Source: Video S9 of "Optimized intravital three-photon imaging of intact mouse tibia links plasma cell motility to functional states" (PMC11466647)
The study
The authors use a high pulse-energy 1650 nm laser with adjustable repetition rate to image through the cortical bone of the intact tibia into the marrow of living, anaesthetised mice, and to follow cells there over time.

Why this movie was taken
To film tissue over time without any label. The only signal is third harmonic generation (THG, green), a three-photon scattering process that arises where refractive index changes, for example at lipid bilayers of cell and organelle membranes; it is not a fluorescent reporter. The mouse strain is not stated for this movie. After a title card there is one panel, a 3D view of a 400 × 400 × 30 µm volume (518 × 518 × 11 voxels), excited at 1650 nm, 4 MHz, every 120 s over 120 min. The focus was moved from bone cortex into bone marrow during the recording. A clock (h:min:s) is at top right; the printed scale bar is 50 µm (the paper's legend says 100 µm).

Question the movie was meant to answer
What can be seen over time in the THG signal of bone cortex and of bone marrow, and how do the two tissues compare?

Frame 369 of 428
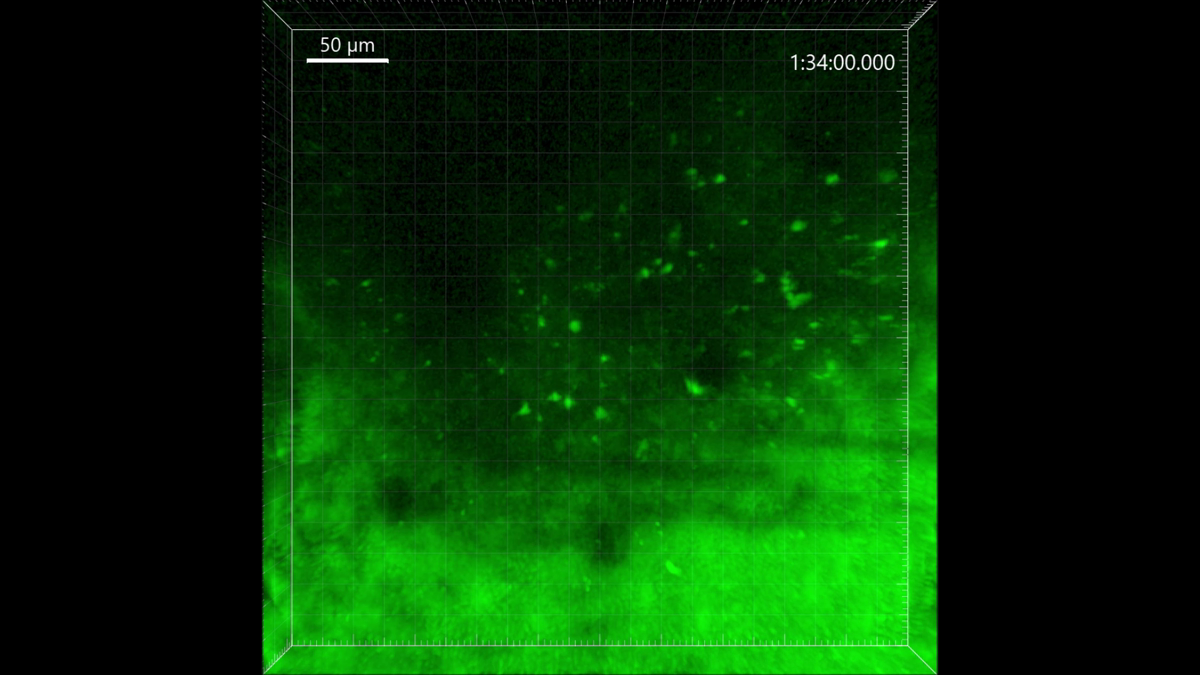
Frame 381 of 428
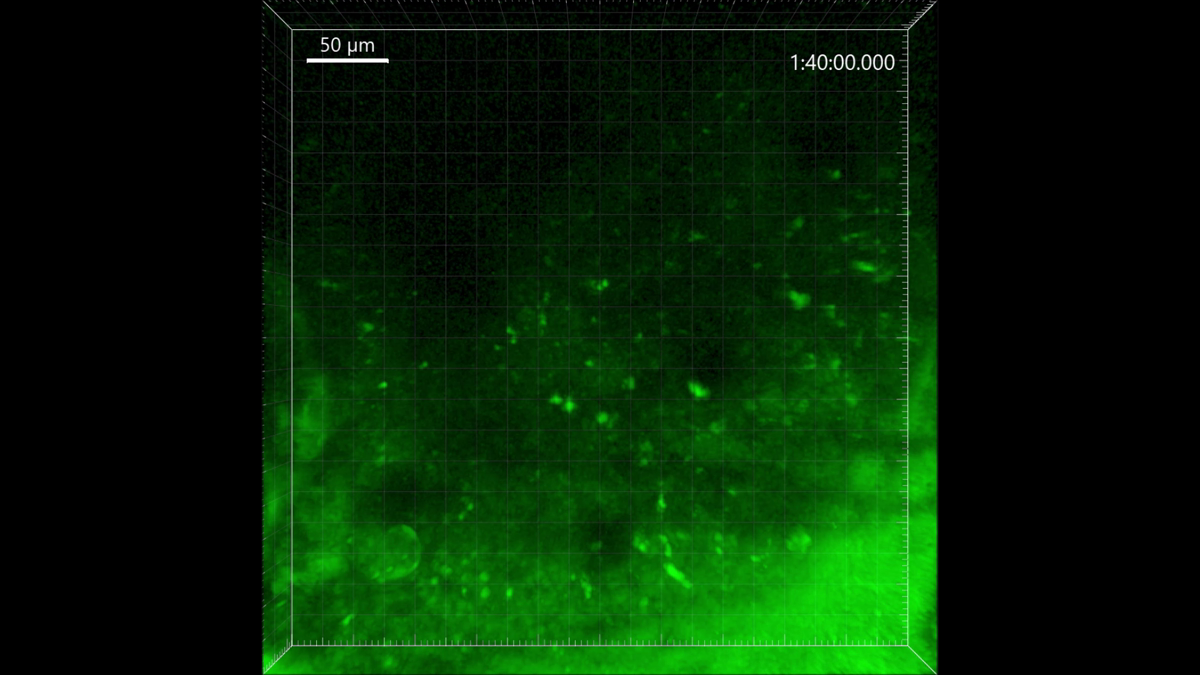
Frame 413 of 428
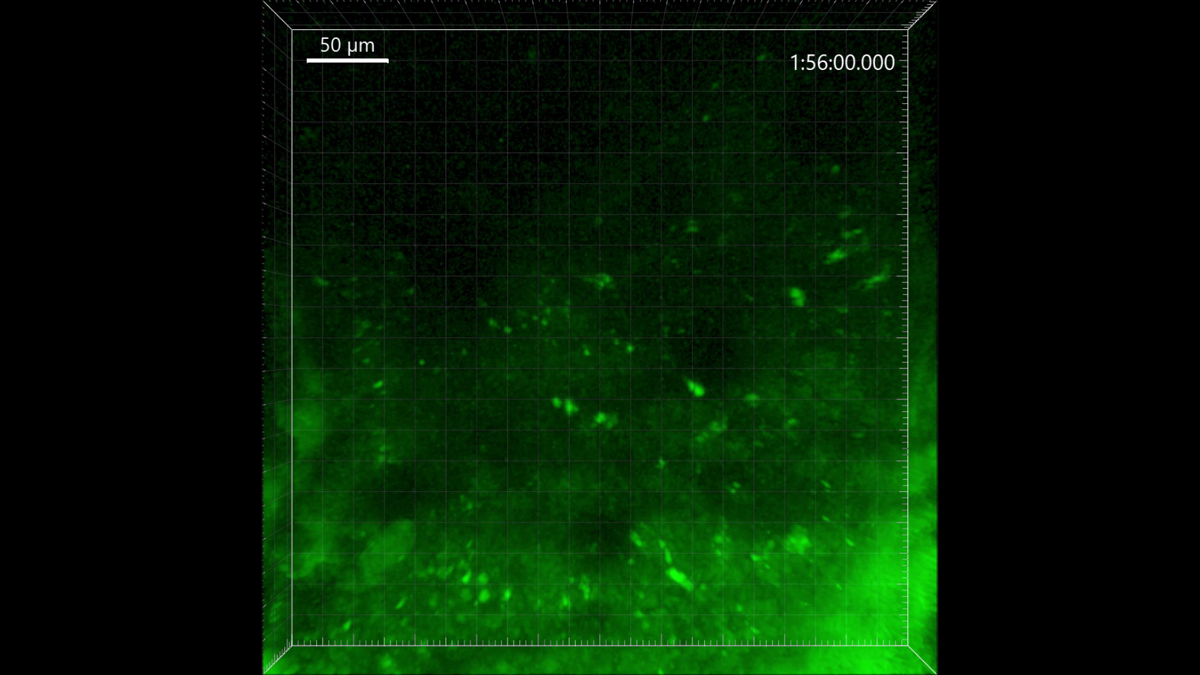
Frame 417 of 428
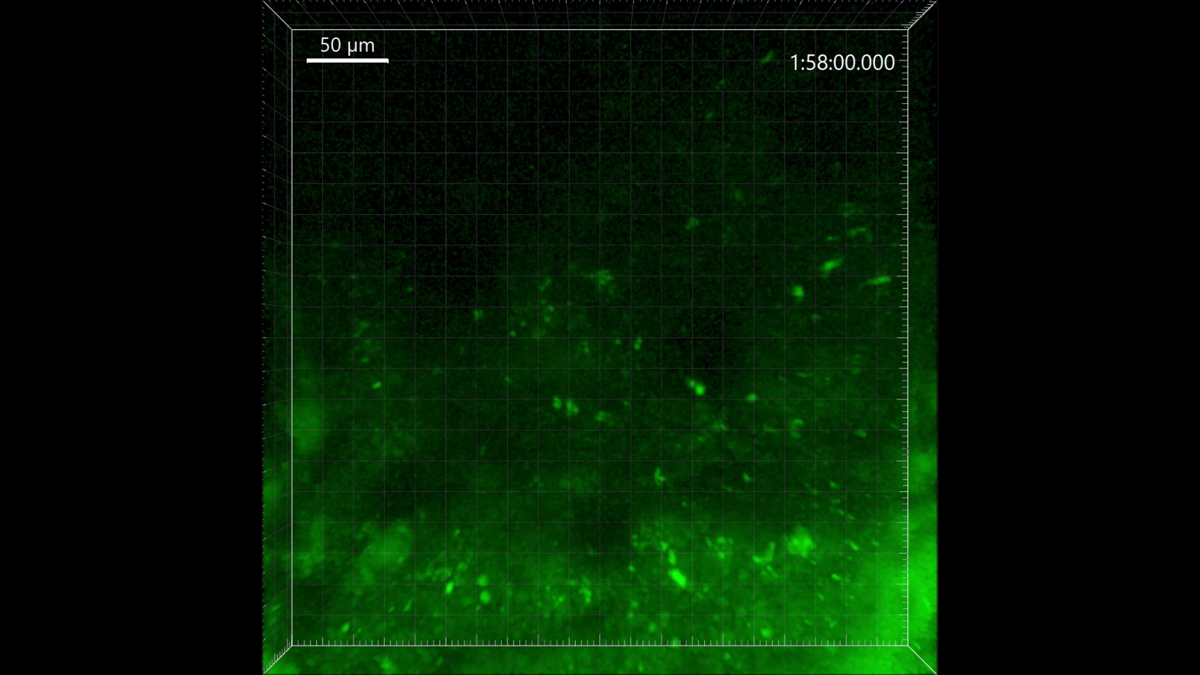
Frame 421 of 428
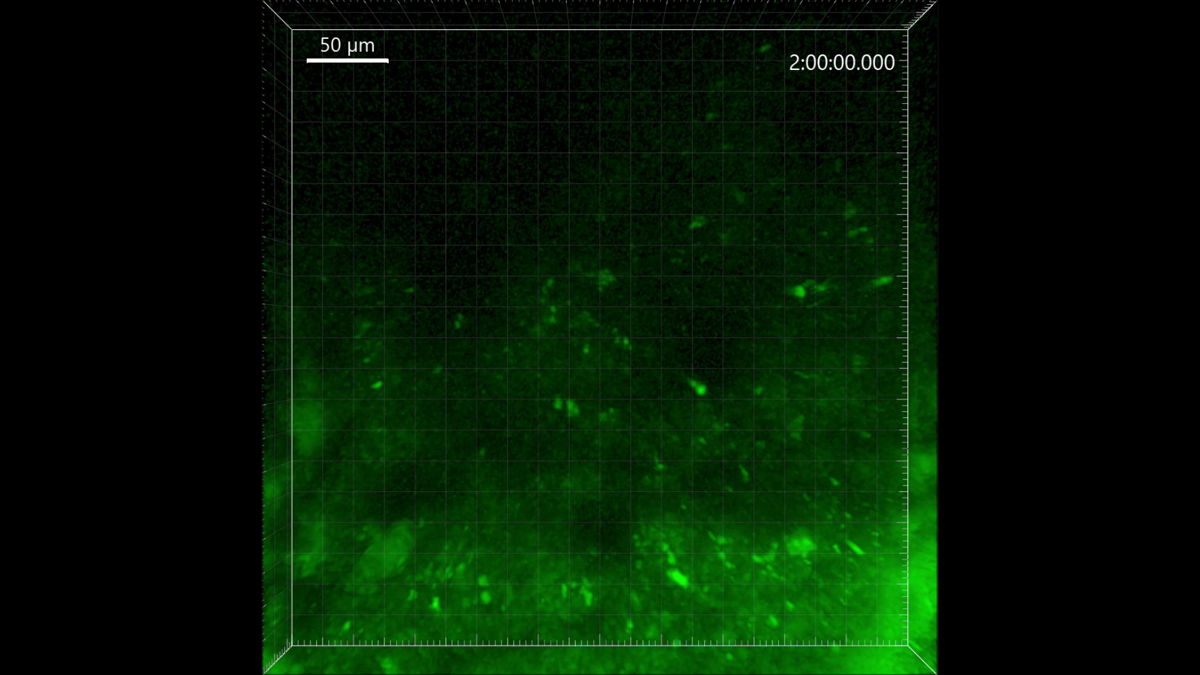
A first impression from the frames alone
A bright cell crawls about 85 µm in 12 minutes, turns sharply near a stationary pair, and stays bright across likely focus steps. Seen: the notes follow this body at every two-minute step from 1:48 to 2:00 at about 6-8 µm/min, while the neighbouring compact pair shifts only 3-4 µm. Drift, marrow creep or a focus change therefore cannot explain the path. Known: the speed fits an interstitially migrating leukocyte, and granule-rich cells are plausible strong THG sources. Inferred: the track starts beside a dark gap that could be a vessel or canal, so the cell may have come out of it. The sharp turn could be steering around an obstacle or a response to the pair.

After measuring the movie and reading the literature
One unlabelled bright cell crawls through shin-bone marrow
Late in one two-hour film of living mouse shin bone, one unlabelled bright body travels about 85 micrometres in 12 minutes past neighbours that barely move, most likely an ordinary migrating white blood cell, although its identity was not tested.

One body, in one movie, is what this finding rests on. Marrow in this label-free film is full of bright bodies, and most sit still. From 1:48 to 2:00 one compact body covers about 87 µm of path (84-92 by scale), 7.2 µm/min, and ends 65 µm from where it began. Tissue around it shifts no more than about 2.6 px per step while it moves 16-32 px. A search not told where to look returned the same track, plus two other chains of at least 8 points; scrambled positions gave none that long in 10 runs. The first reader's observation holds.

Several tests could not be done. Nothing labels the cell type or vessels, and the raw stack is unavailable. Supplementary Table III and matched timing suggest Video S8 is the red channel of this recording, but I could not align it, so whether the body is a B-lineage cell stays open.

Evidence also cuts against a wider claim. Video S10, searched the same way, held no such mover, 0 of 1, although pasted brighter movers were found every time. Overall change is raised from 1:36 onward, so slow focus creep is not fully excluded. The start of the track, at 1:44-1:46, is faint.

The details need narrowing. The 'sharp turn' is about 80 degrees over two steps and overlaps a volume step at 1:54. The next leg runs nearly outward from the view centre, as a cell rising in depth would; the box perspective is too weak to explain all of it (1.10 against 1.24), but may exaggerate the turn. Passing 10 µm from the pair is unremarkable where 80% of random points lie within 12 µm of a bright body. Brightening at the dark gap fits entry into the imaged slab as well as vessel exit.

The best reading is a crawling leukocyte, perhaps myeloid; that is inferred. Label-free THG-bright leukocytes crawling in living tissue are already reported in a tumour setting (PMC5974075), and labelled granulocytes were tracked in skull marrow (PMC3625565). What remains is an example in marrow through intact tibia.

The source uses this video for tissue strain; Figures 6 and 7 track only tdRFP cells. Its high-THG plasma cells average 0.25 µm/min, so this body is probably not one. The long chains begin at 90 min or later, but focus was moving deeper then, so laser recruitment is untested. Overlaying the raw S8 and S9 channels would decide the B-lineage question.

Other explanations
1. Drift, marrow creep or strain (under 2%): neighbour shifts of at most about 2.6 px cannot give 16-32 px steps.
2. Oblique tube cut at successive depths (about 6%): against it, neighbours are nearly still during the 30 px steps at 1:46-1:52, where no discrete focus jump is seen. For it, overall change is raised from 1:36 and the raw stack is unavailable.
3. Perspective from a cell moving in depth: the first leg is tangential, so cannot be this. The second is nearly radial (119 to 122 degrees; radius ratio 1.24), while the whole box allows 1.10. It may exaggerate the turn but cannot produce all of leg two.
4. Mis-linked cells (about 10%): no 8-point chain in scrambled data; weakest at 1:44-1:46 and in the crowded 1:54-1:56 step.
5. B-lineage leukocyte (about 20%, within the leukocyte reading): the source says marrow B cells can go 40 µm in 10 min, not far below this body's net 65 µm in 12 min. A high-THG plasma cell is unlikely (0.25 µm/min on average).
6. Recruitment by laser exposure (under 10%, overlaps the leading reading): the three chains of at least 8 points begin at 90 min or later, and synthetic movers pasted from 10 to 70 min were recovered. Against: focus moved deeper over the same period, and transient detections did not simply rise (122, 36, 35, 26, 87, 85 per 10 time points); the paper saw no neutrophil increase by histology.

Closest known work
Nearest: PMC5974075 (passages opened): label-free multiharmonic intravital tracking of interstitial leukocytes in tumour-associated tissue, strong neutrophil THG, a path of about 140 µm and peaks above 20 µm/min. Same: THG-bright leukocytes migrating without labels. Left as new here: one such track in marrow through intact tibia.
PMC3625565 (passages opened): LysM-GFP granulocytes tracked in skull marrow, faster after LPS. Labelled, stimulated.
PMC5109028 (passages opened): THG separates human neutrophils, monocytes and lymphocytes; no marrow migration.
PMC9346000 (passages opened): labelled HSCs in intact tibia, about 0.1-1.5 µm/min.
PMC8849342 (passages opened): 1650 nm THG in tumour and excised ossicle; cites label-free leukocyte migration.
PMC11466647 (source; opened).

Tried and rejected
First S10 tracker found 0 long displacements but its null ran out of memory; replaced by the spike-in-tested search. Import error in a check. Aligning S8 to S9 failed spatially (best score 3.4, at the search limit), so the tdRFP values at the mover in a check (bright at 1:46, zero from 1:56) are not evidence either way. Depth motion as sole cause of leg two: too small. Steering by the pair: not above local crowding. Late onset as biology: confounded with focus depth.

